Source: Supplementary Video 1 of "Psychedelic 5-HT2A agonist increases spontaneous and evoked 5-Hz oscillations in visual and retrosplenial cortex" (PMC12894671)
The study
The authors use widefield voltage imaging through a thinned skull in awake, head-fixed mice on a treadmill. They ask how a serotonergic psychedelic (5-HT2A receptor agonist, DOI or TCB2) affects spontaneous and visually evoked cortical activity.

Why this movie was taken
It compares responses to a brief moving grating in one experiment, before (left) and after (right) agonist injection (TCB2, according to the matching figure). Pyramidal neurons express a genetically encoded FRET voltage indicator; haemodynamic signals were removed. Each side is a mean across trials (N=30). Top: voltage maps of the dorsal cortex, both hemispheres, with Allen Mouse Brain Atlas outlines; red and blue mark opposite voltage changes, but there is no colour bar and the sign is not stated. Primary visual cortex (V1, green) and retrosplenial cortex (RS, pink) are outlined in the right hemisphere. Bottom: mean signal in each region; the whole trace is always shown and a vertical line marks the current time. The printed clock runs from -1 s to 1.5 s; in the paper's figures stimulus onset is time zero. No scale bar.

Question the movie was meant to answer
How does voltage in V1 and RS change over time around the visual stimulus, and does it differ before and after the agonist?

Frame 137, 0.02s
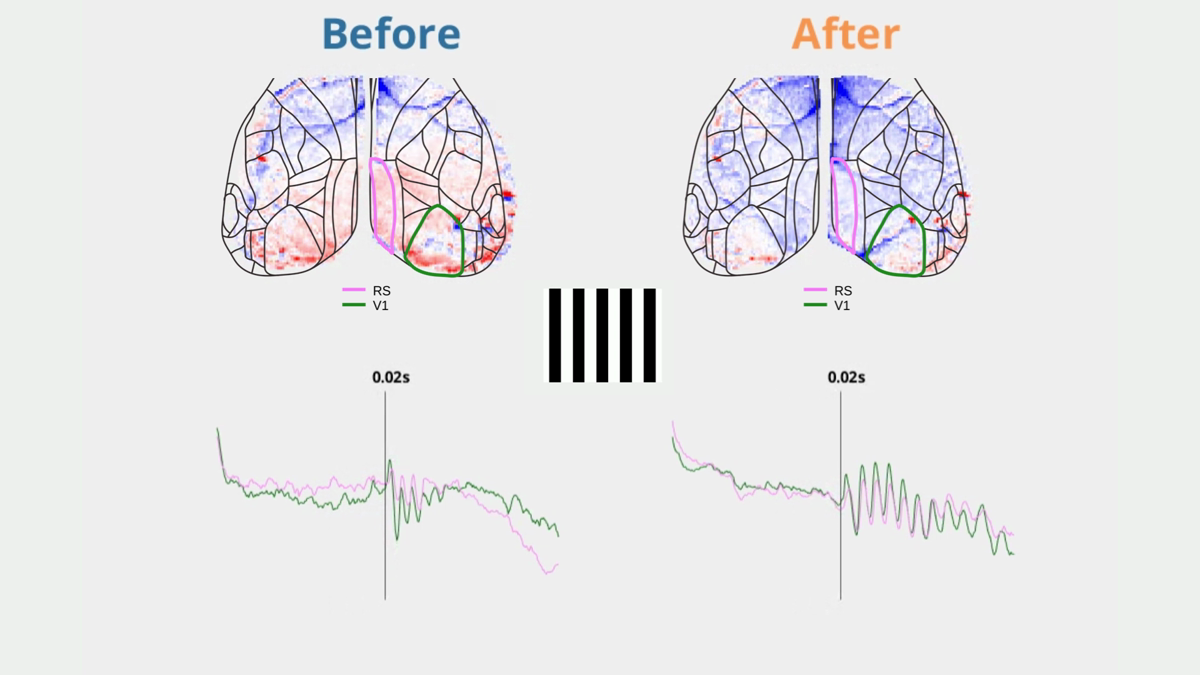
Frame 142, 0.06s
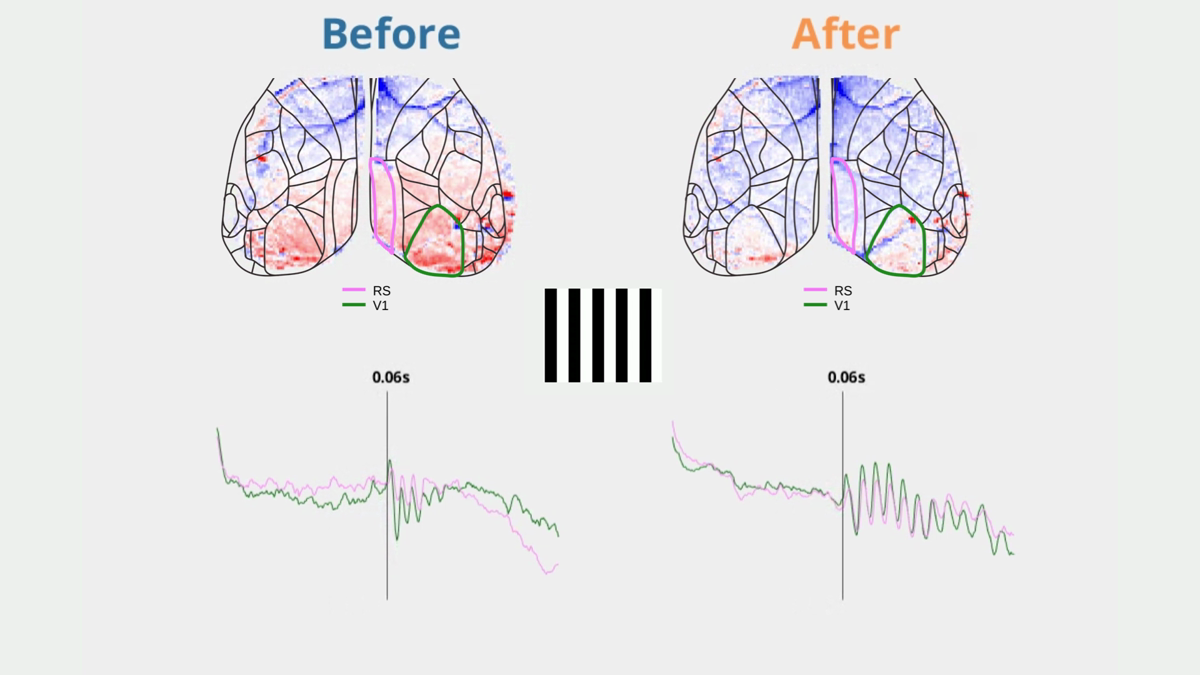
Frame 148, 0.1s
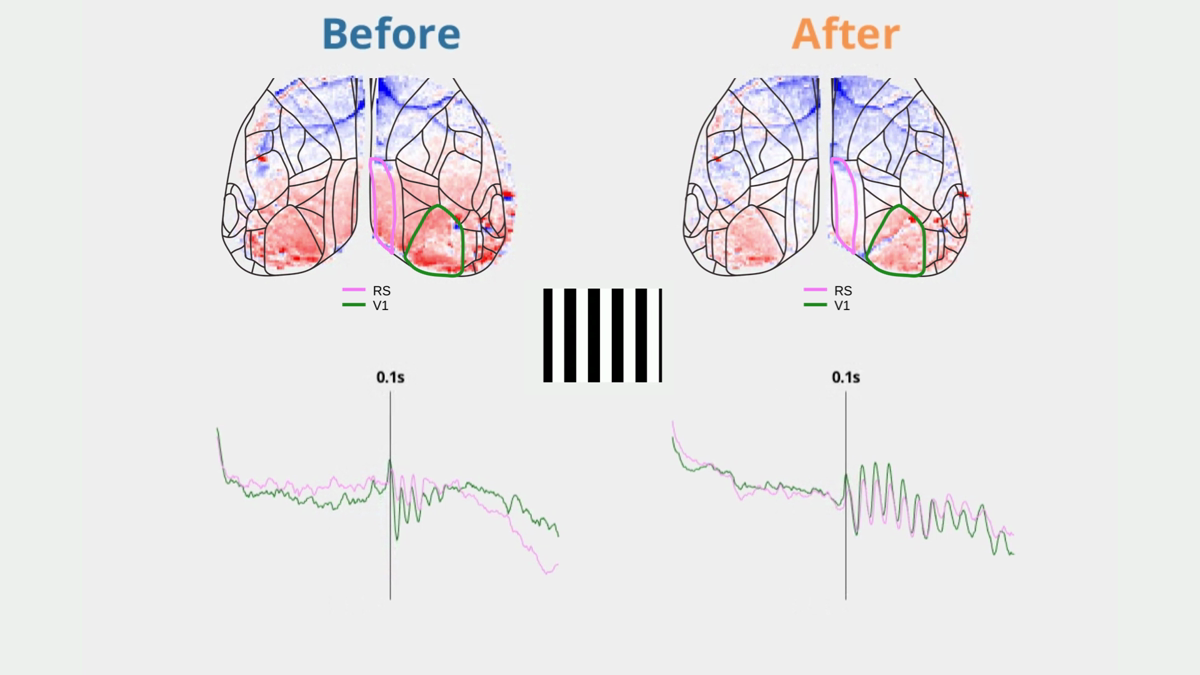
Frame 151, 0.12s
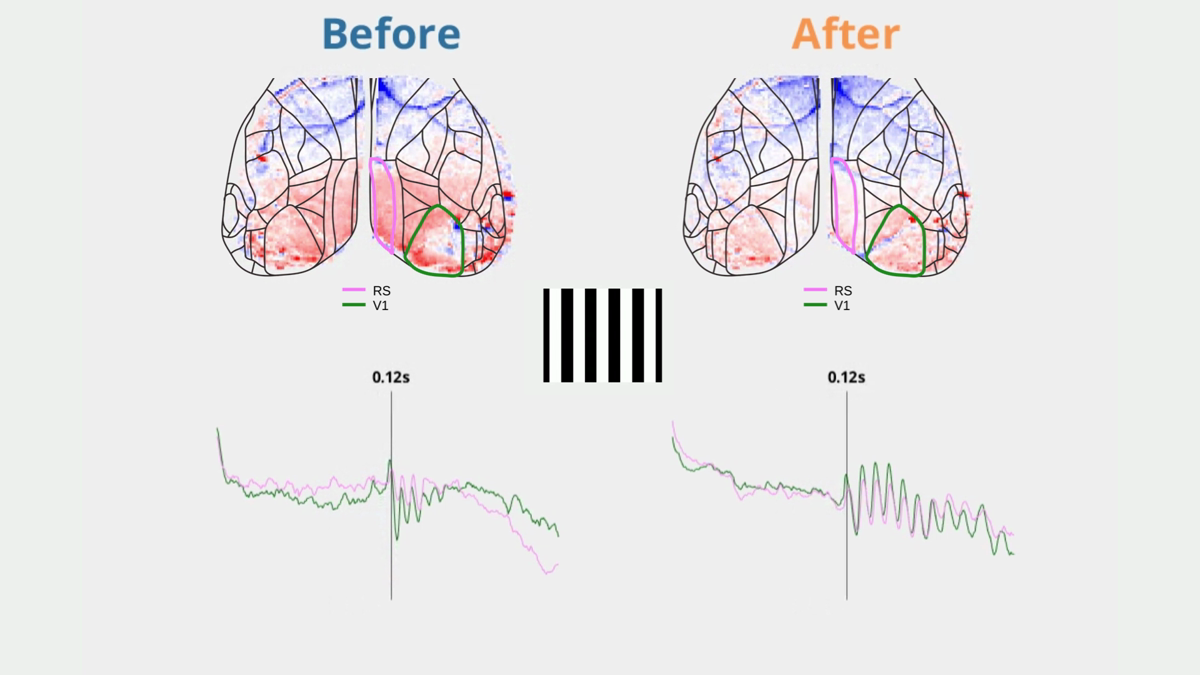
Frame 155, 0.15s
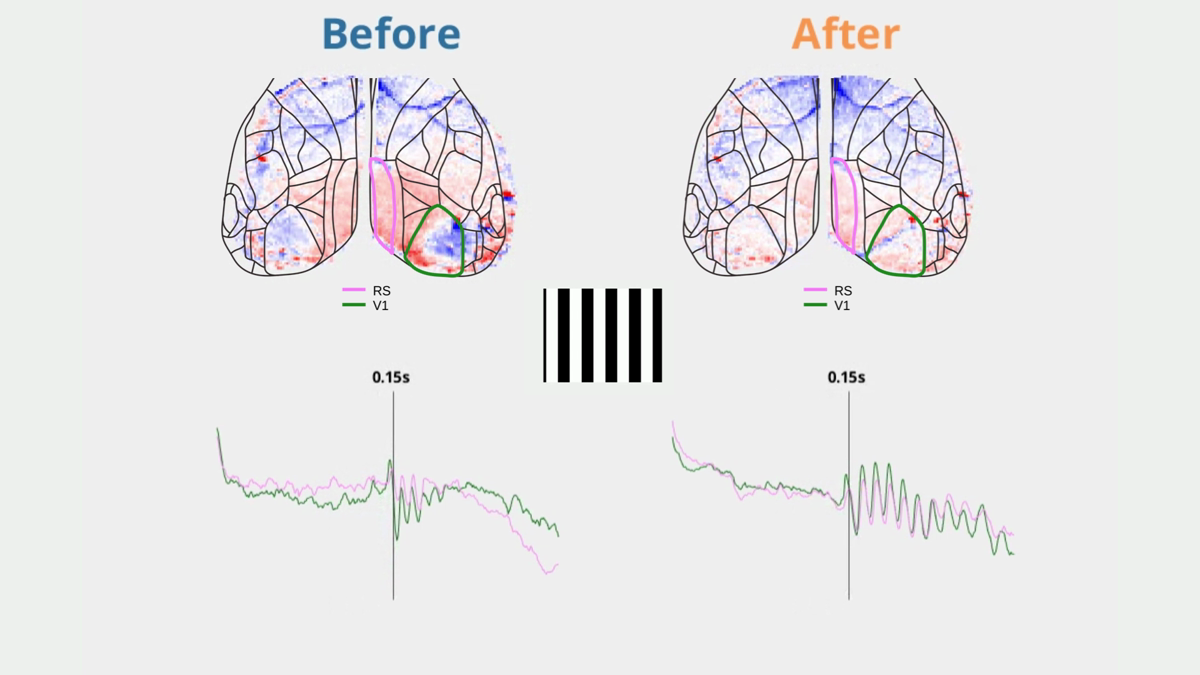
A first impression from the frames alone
The first visual volley is spared while later cycles grow beyond it. Seen: the first V1 crest comes near 0.09 s in both conditions and climbs about as far from stimulus onset. After the agonist the second V1 peak, near 0.35 s and after the grating has gone, exceeds the first, and the third and fourth are about as high. Before it, each rebound is smaller than the first peak. Inference: the agonist acts more on feedback or rebound than on feedforward visual gain, so the response separates into an input stage and a reverberation stage. Thalamic rebound bursting or stronger recurrent excitation could do this.

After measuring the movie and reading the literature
Psychedelic boosts visual after-ringing, not first response
In one experiment in one mouse, after a psychedelic the visual cortex's first voltage response to a brief grating showed no clear increase, while the slow ringing after it became larger and slower; the rebound already outgrew the first response before the drug, and the paper's own figure plots the effect.

The decisive test, single-trial first peaks across animals, cannot be run: the movie holds one experiment's before and after averages. Everything here is 1 of 1 experiment.

When the mouse sees a 0.2-s grating, V1 depolarises, swings negative, then rings. The question was whether the agonist spares the first swing while enlarging the ringing. I read the drawn traces and, separately, the map colour in V1 of both hemispheres. The first crest falls near 0.1 s in both conditions and climbs about equally from stimulus onset (right V1 0.236 before, 0.274 after; left 0.218, 0.214). Before agonist, later crests stay well below the first; after it, they match or pass it.

Several measurements narrow this. The whole cortex sags just before onset after agonist, so the answer depends on the baseline: raw first peaks are lower after agonist in 6 of 8 readings and higher in 2 (right V1, +2% and +16%); with motor cortex subtracted, lower in 8 of 8, by 7-41%. 'No clear increase' is the safe wording. The second crest's excess over the first is negligible in left V1, about one SEM in Fig. 3a (by eye), and seen in only 1 of 4 single trials visible whole in Fig. 4b. Measured from the trough, the rebound was already twice the first rise before any drug. What changes most clearly is the rebound: larger in 4 of 4 readings (31-42%), later (0.29 to 0.38 s) and slower in rhythm (roughly 5.8 to 4.2 Hz).

The best reading is that a grating gives one obligatory response that may trigger an intrinsic bout, and the agonist acts on the bout. Before drug, trials without bouts still show the first peak (Fig. 3a-ii), and Fig. 1c trials show later cycles reaching or passing a small first response. The stages are therefore separable without the drug. Longer, better-locked bouts may account for part of the growth in the average. Simple rebound from deeper inhibition is not favoured, since the first fall is smaller in 4 of 4 readings. Recurrence, feedback and thalamus are untested.

The paper plots these traces and reports greater power and duration in seven of seven experiments; in the parts I read it does not mention the first peak or the slowing. The nearest known result, PMC8018737, shows that visual familiarity lowers the first-cycle peak while later 5-Hz cycles are not significantly changed. What is left as new is a possible acute drug counterpart, in one experiment without a saline control.

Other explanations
1. The first response is actually reduced, not spared (about 45%, compatible with the main explanation). For: lower in 6 of 8 raw and 8 of 8 motor-subtracted readings. Against: unchanged on the trace from onset (31 vs 29 px), and +16% in right V1 map colour from onset.
2. Averaging effect: later cycles look bigger because bouts last longer and are better phase-locked (about 40% as a contributor). For: median single-trial power rises little in Fig. 3e while median duration rises from about 0.65 to 1.05 s. Against: oscillating trials here are nearly equal (22 vs 24 of 30), and the experiment means of power rise (p=0.016). Needs single trials; not run.
3. Thalamic T-type rebound bursting (about 20%). For: a longer hyperpolarisation; reviewers raised thalamocortical loops. Against a simple deeper-inhibition version: the first fall is smaller in 4 of 4 readings. Thalamus was not recorded; the authors cite work placing the origin outside it.
4. Offset response to the grating (below 10%). The pre-drug second peak is 90 ms after offset, but the after-drug one is 180 ms after offset and many cycles follow.
5. Drift, display scaling or saturation (below 10%). Fig. 3a prints both conditions against one scale bar with the same shapes. Slow drift does limit comparison of absolute crest heights.
6. Order, time, arousal or injection stress: not excluded; no saline group, as a reviewer noted.

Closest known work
PMC8018737 (opened): nearest. Whole-cell V1 recordings after visual familiarisation: 5-Hz Vm oscillations appear; the first-cycle Vm peak is lower (p=0.0013) while cycles 2 and 3 do not differ significantly; first-cycle firing falls and most cells prefer cycles 2-3. Layer-5 EPSCs rise and thalamocortical strength falls; a recurrent model with weaker feedforward input reproduces it. Same: first cycle separated from later approximately 5-Hz cycles that outlast the stimulus. Different: visual experience instead of an acute 5-HT2A agonist; single cells. Left as new: an acute drug giving a similar split in population voltage, with a slower rhythm, in 1 experiment.
PMC12894671 (source; opened): plots the traces and reports longer, stronger evoked 5-Hz bouts; no statement found on the first response.
PMC7575641 (passages opened): in serotonin-transporter knockouts, familiarity-evoked theta oscillations last longer while naive visual responses are similar. Chronic genetic change, spiking only.
PMC7138610 (passages opened): abstract says 5-HT2A receptors act divisively on V1 response gain, consistent with a first response that is not boosted; no ringing in the passages read.
A 2019 study of DOI, V1 response gain and temporal dynamics is recalled from memory only; a title-word search did not return it, so it is untested and could narrow what is new.

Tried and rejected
- Display or scale mismatch: rejected as the main cause (Fig. 3a shares one scale bar). A trace-on-map regression gave 86 vs 70 px per colour unit for right V1 (r 0.88, 0.82) and 46 vs 69 for left V1 (r 0.60, 0.81). These slopes do not match well; the extracted after-agonist green trace has gaps (276 vs 338 columns), and the drawn trace is from the right hemisphere only, so this check did not prove equal scaling.
- Colour saturation: rejected (at most 2.4%).
- Noise producing the first crest: rejected (right V1 pre-stimulus 90-ms change at most 0.137 before, 0.045 after).
- Grating-offset response as cause of the after-drug second peak: rejected on timing and continued cycling.
- Deeper first hyperpolarisation driving a larger rebound: not supported (first fall smaller in 4 of 4 readings).
- 'Rebound exceeds the first response only after drug': rejected when measured from the trough; true only for absolute crest height.
- No other movies exist, so repetition could not be tested.

